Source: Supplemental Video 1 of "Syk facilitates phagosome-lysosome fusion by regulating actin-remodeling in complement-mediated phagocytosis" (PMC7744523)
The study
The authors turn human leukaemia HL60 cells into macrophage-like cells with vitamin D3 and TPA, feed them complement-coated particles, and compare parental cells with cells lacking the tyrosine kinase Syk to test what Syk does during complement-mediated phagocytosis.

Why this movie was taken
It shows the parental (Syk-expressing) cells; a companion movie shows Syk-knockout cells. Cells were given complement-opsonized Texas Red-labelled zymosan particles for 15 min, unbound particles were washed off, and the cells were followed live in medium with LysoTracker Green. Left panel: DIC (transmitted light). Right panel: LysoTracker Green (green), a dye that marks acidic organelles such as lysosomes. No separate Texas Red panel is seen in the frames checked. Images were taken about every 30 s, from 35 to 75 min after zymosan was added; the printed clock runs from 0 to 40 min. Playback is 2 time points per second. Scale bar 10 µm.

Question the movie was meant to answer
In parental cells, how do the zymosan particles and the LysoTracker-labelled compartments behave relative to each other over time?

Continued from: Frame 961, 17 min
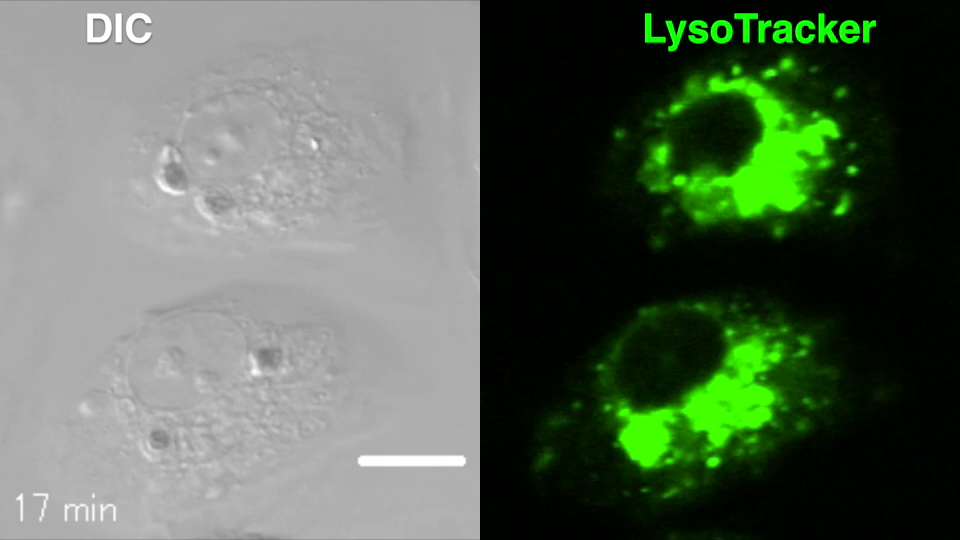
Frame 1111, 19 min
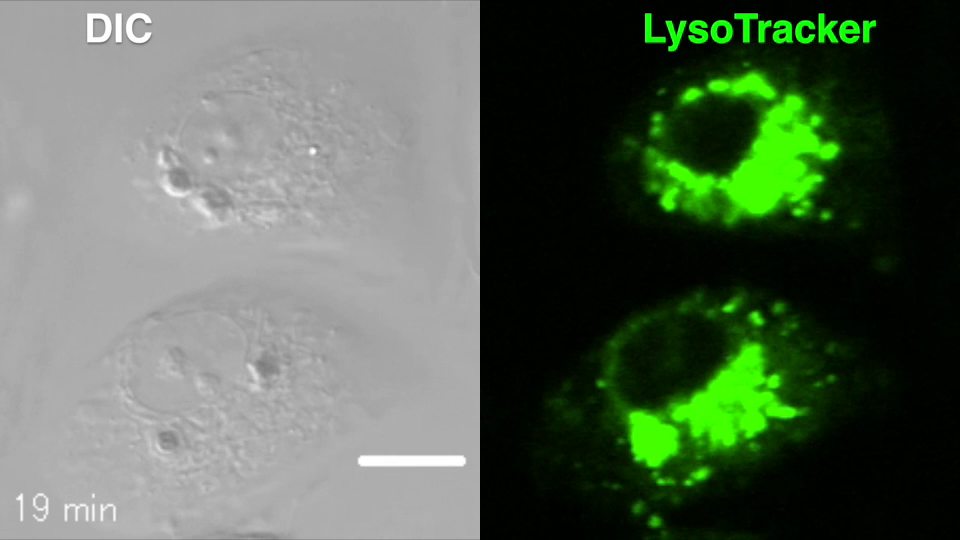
The upper cell is now keeping acidic vesicles at both particles, so the outer one's recruitment looks less provisional. Its LysoTracker rim briefly closes into a nearly complete ring, then becomes a patchy haze with puncta, but does not disappear as the earlier rim did. Between the particles, vesicles form short rods and a hook that change shape every 30 seconds, perhaps lysosomal tubules or vesicles clumping along microtubules. The outer particle shifts about 0.6–0.9 µm toward the inner one, mostly in one step. The inner particle stays put with its dim, uneven signal, consistent with slow maturation but not yet a bright phagolysosome.

The lower cell moves its far-end phagosome and patch about 0.7 µm toward the main cluster, mostly early, while the nucleus barely shifts: probably another short dynein-driven run. The patch becomes compact again, then slightly lobed, so the loosening in the last note was not lasting dispersal. The second particle also shifts toward the cluster, though a focus change may contribute.

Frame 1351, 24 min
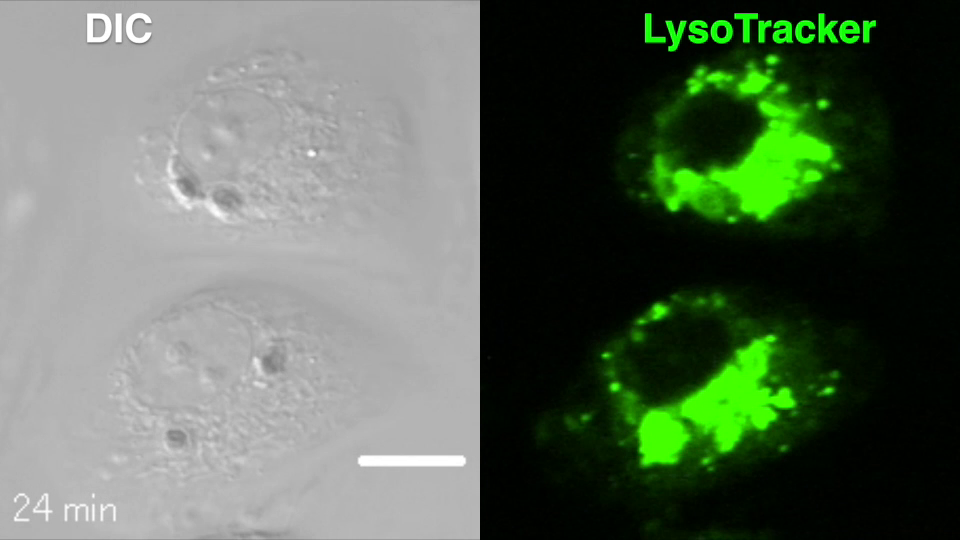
The upper cell has probably acidified the phagosome around its inner particle and is now closing acidic membrane around the outer one. The inner particle keeps a dim, fairly even LysoTracker disc throughout. By the end it is a particle-sized body with a slightly brighter rim, which out-of-focus lysosomes would be unlikely to outline. The rim may be the thin fluid space between yeast wall and phagosome membrane, or very tightly docked vesicles. It is still far dimmer than the main cluster, so acidic content is perhaps arriving by small or partial fusions. Around the outer particle, bright clumps and puncta link up from about 20 min, and by about 23 min signal surrounds it on every side, with a dimmer centre that has itself brightened. It is unevenly thick and the particle still lags, but it is the first closed coat lasting several time points.

Both particles move about 1 µm inward while the nucleus drifts about half as far in a different direction, again fitting dynein transport.

The lower cell's far-end patch briefly joins the main cluster, then nearly separates, suggesting repeated vesicle contact rather than stable merger. Its particles shift largely with the nucleus, so much of this is whole-cell drift, and both keep their acidic signal.

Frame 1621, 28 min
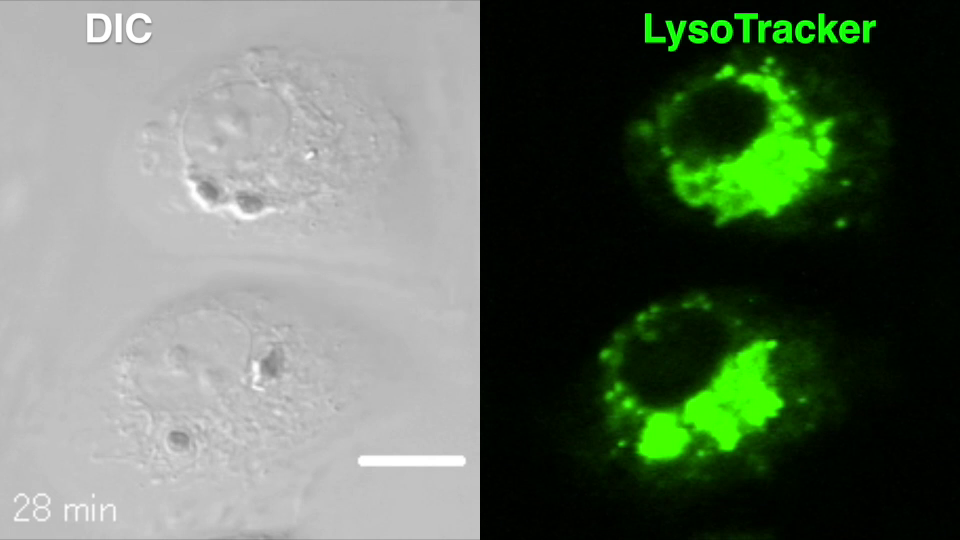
The upper cell is drawing both phagosomes toward its main lysosome cluster and adding acidic content to the inner one. The particles advance about 2 µm along the nuclear edge, while the nucleus drifts about 1 µm mostly in another direction, so most of this is movement within the cytoplasm, probably by dynein. Each particle makes its largest step alone: the inner one jumps about 0.8 µm at about 26 min, and the outer one about 0.7 µm more than a minute later, so their spacing widens and then closes. That fits separate motor runs better than one shared moving region of cytoplasm.

The inner phagosome's LysoTracker signal climbs gradually and its outline blurs into the cluster, as expected if more lysosomes dock and fuse; overlapping lysosomes could add to this. The outer particle keeps a closed ring, thickened by clumps, around a dimmer centre that hardly changes. Its recruitment thus looks lasting rather than provisional, although the ring could be docked vesicles or acidic fluid around the particle.

The lower cell holds both particles nearly still with bright signal. Its cluster loses its outer fingers and becomes more compact, and the far-end patch still barely touches it, consistent with a later, more stable stage.

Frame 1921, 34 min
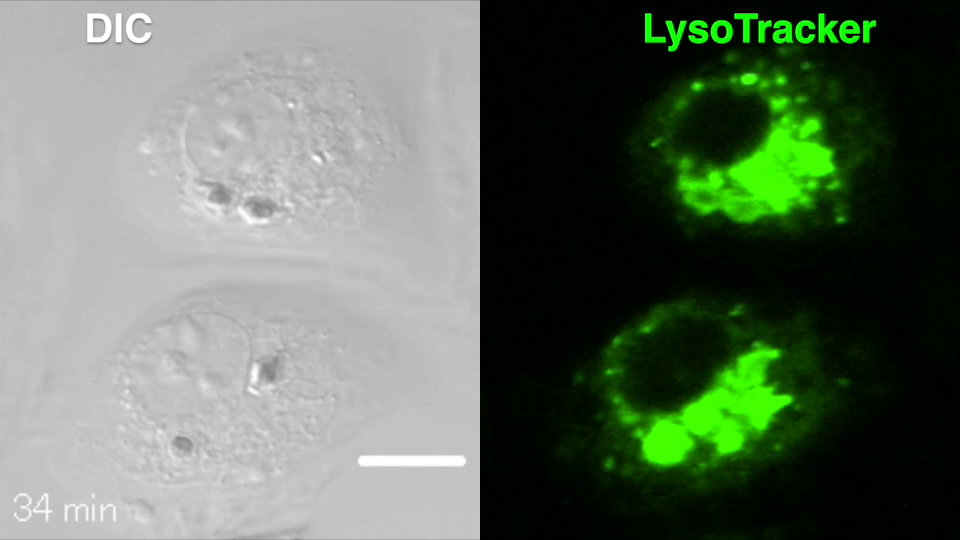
The upper cell keeps both phagosomes beside its main lysosome cluster, each now with a stable acidic coat. The inner particle is covered by a particle-sized LysoTracker disc with a slightly brighter rim, joined to the cluster and level in brightness throughout. This further supports an acidified phagosome still exchanging content with lysosomes. The outer particle keeps a closed ring around a dimmer centre; clumps along its nuclear side keep rearranging, but the ring's thinnest parts fill in rather than open. Vesicles are probably still docking there, and some may be fusing. Both particles advance about 1 µm together, mostly in the second half of the interval, while the nucleus moves less; dynein or shared cytoplasmic flow could explain this. The lysosome arm over the far side of the nucleus breaks into separate puncta early and stays that way.

The lower cell holds its particles almost still, apart from slight whole-cell drift. The far-end patch rounds up and stays bright, consistent with a mature phagolysosome. The second particle's patch begins to dim slightly after about 30 min and shows as a paler disc against the cluster, perhaps less acidic content or a small change in focus. The main cluster spreads into lobes again, so the compaction noted earlier was not a stable end state.

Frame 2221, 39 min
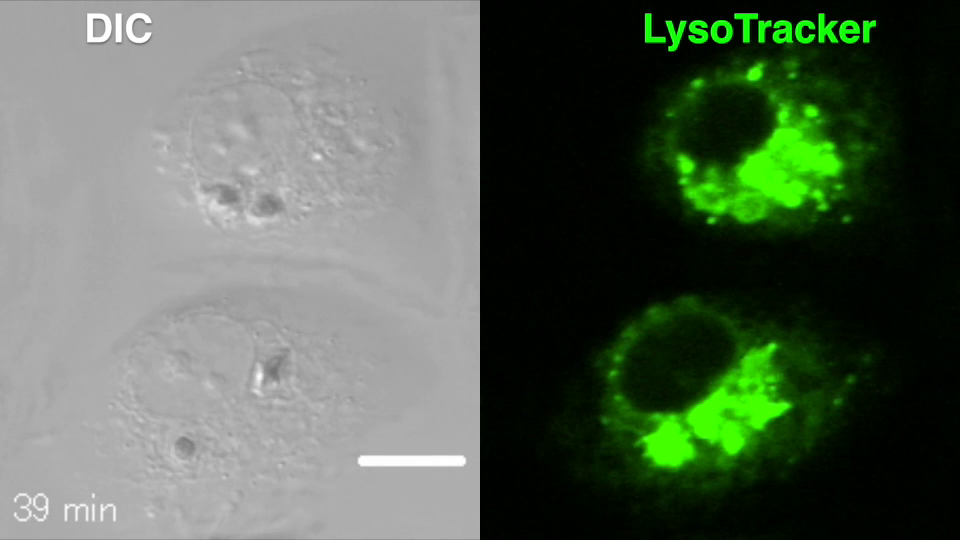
The upper cell keeps both phagosomes wrapped in acidic signal, and the outer one's coat becomes easier to see. Bright clumps along its nuclear side thin out, and at about 37 min a round, particle-sized LysoTracker ring with a dimmer centre stands clear, with separate puncta nearby. The ring then becomes grainier but stays closed, as expected of vesicles docking on a lasting coat. The inner particle keeps its evenly rimmed disc, which pulls slightly clear of the main cluster and then touches it again. Its signal therefore seems to belong to the phagosome rather than to overlapping lysosomes, probably an acidic space around the yeast wall, though a tight shell of docked vesicles would look similar. Particles and nucleus shift together by roughly 1 µm or less, so inward transport has largely ended.

The lower cell also holds its particles still. Its bright far-end patch goes from round to lobed and loses most contact with the cluster, suggesting that vesicle exchange continues around even this advanced phagosome. The second particle's patch keeps fading, while the upper inner phagosome holds its brightness, so this is not general dye loss; reduced acidic content or a focus change is possible. Fewer puncta and more haze around its nucleus may partly reflect focus.

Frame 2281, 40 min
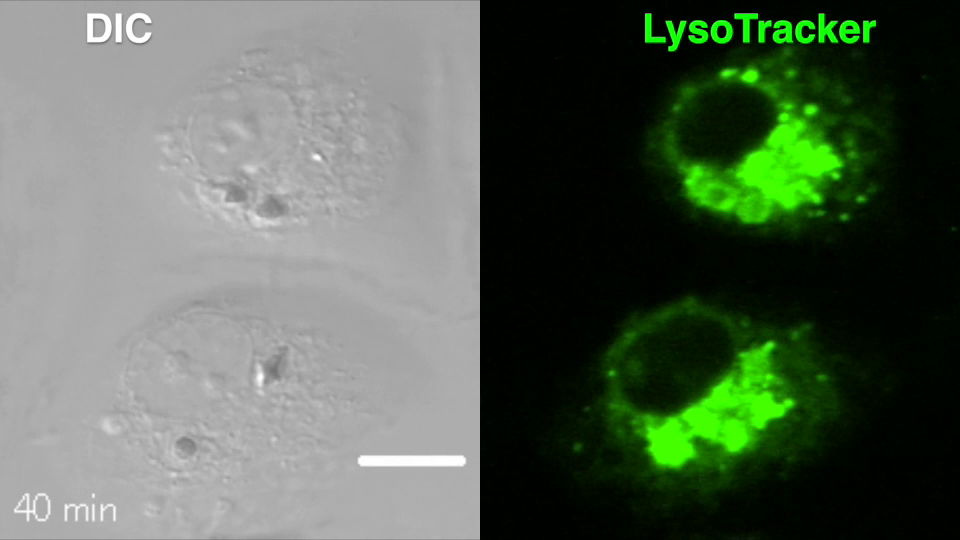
The upper cell ends the movie with both phagosomes still carrying a lasting LysoTracker coat. The outer ring stays closed; in the last 30 seconds it looks smoother around its dim centre, as the bright puncta beside it appear to join it or leave the focal plane. Docking followed by some fusion would explain this, but a tight vesicle shell remains possible, and the smoother ring has one time point. In the same step the outer particle moves roughly 0.5 µm toward the inner one while the nucleus barely shifts, so inward transport had not quite ended, as I suggested. The inner particle keeps its rimmed disc against the cluster.

The lower cell holds both particles still. The far-end patch stays bright and touches the cluster again, while the second particle's patch remains an even but dimmer disc than earlier.

These Syk-expressing cells thus bring particles and acidic compartments together at very different speeds. Syk's role needs the knockout movie.

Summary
These macrophage-like cells bring complement-coated zymosan and acidic lysosomes together from both sides: vesicles gather on particles, and particles move toward the perinuclear lysosome cluster. In the lower cell, vesicles bordered the far-end particle at 0 min, formed a ring by 1 min and filled into a bright patch by about 4–5 min. The particle then carried this patch inward in bursts and pauses, mostly by 19 min, ending about 8 µm from its start (roughly 7 µm after allowing for nuclear drift). Dynein on microtubules probably drives this. The second particle moved about 2.5 µm to the nuclear edge in the first 4 min while gaining its patch, then stayed; its signal faded somewhat after 30 min.

In the upper cell, lysosomes repeatedly visited both particles while their gaps stayed dark. The inner particle gained a lasting haze from about 10 min, a disc from 15 min and a rimmed disc by 24 min. The outer one gained haze from about 13 min and a closed, uneven ring by about 23 min that lasted to the end. Both moved inward about 6 µm. Recruitment, probable fusion and acidification were therefore gradual and unsynchronized.

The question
In these parental cells, all four particles ended with lasting LysoTracker signal, and all moved inward, three of them substantially. The movie answers the question clearly for association: compare the upper cell's dark gaps at 5 and 9 min with its coated particles at 24 and 40 min, and the lower far-end patch at 6, 12 and 24 min. It answers only partly for mechanism. LysoTracker cannot separate docked lysosomes from an acidified lumen, the signal saturates, and internalization is unproven early on. In the companion Syk-knockout movie, the particles followed stayed darker than the surrounding cytoplasm for the whole 40 min, although lysosomes lay nearby. This suggests Syk promotes the step from contact to acidic signal, but a few cells per genotype need quantification and rescue.

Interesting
1. Lysosome contact did not ensure acidification. Vesicles touched the upper particles for about nine minutes (inner) to twelve (outer) while the gaps stayed dark. Sealing, Rab7- and SNARE-dependent fusion, or an actin coat may be limiting. Actin can both block early phagosome–lysosome contact and help later fusion [PMC7946854]. In the paper's sister movies with Candida, a parental phagosome became brightly acidic after its F-actin coat thinned, whereas a knockout one lost and regained actin and stayed dim. I am fairly sure of the delay, unsure of its cause. SiR-actin with outside-only antibody staining and pH-sensitive zymosan would test this here.

2. Acidic recruitment preceded most inward movement for three particles; for the lower second particle the two coincided. Maturation may recruit dynein; in other phagosomes, Rab7 and RILP do this [PMC4752818]. The two upper particles made their largest steps more than a minute apart, which argues against shared flow alone. Confidence is moderate for the order and low for causation. V-ATPase inhibition, dynein inhibition and particle tracking could separate the steps.

3. The bright far-end patch kept alternating between smooth and lobed, and touching and leaving the main cluster. This suggests continuing vesicle exchange after maturation. Confidence is moderate, because focus and saturation contribute. Fast unsaturated 3D imaging with LAMP1 and a preloaded lysosomal dextran would distinguish docking, fusion and tubule budding.

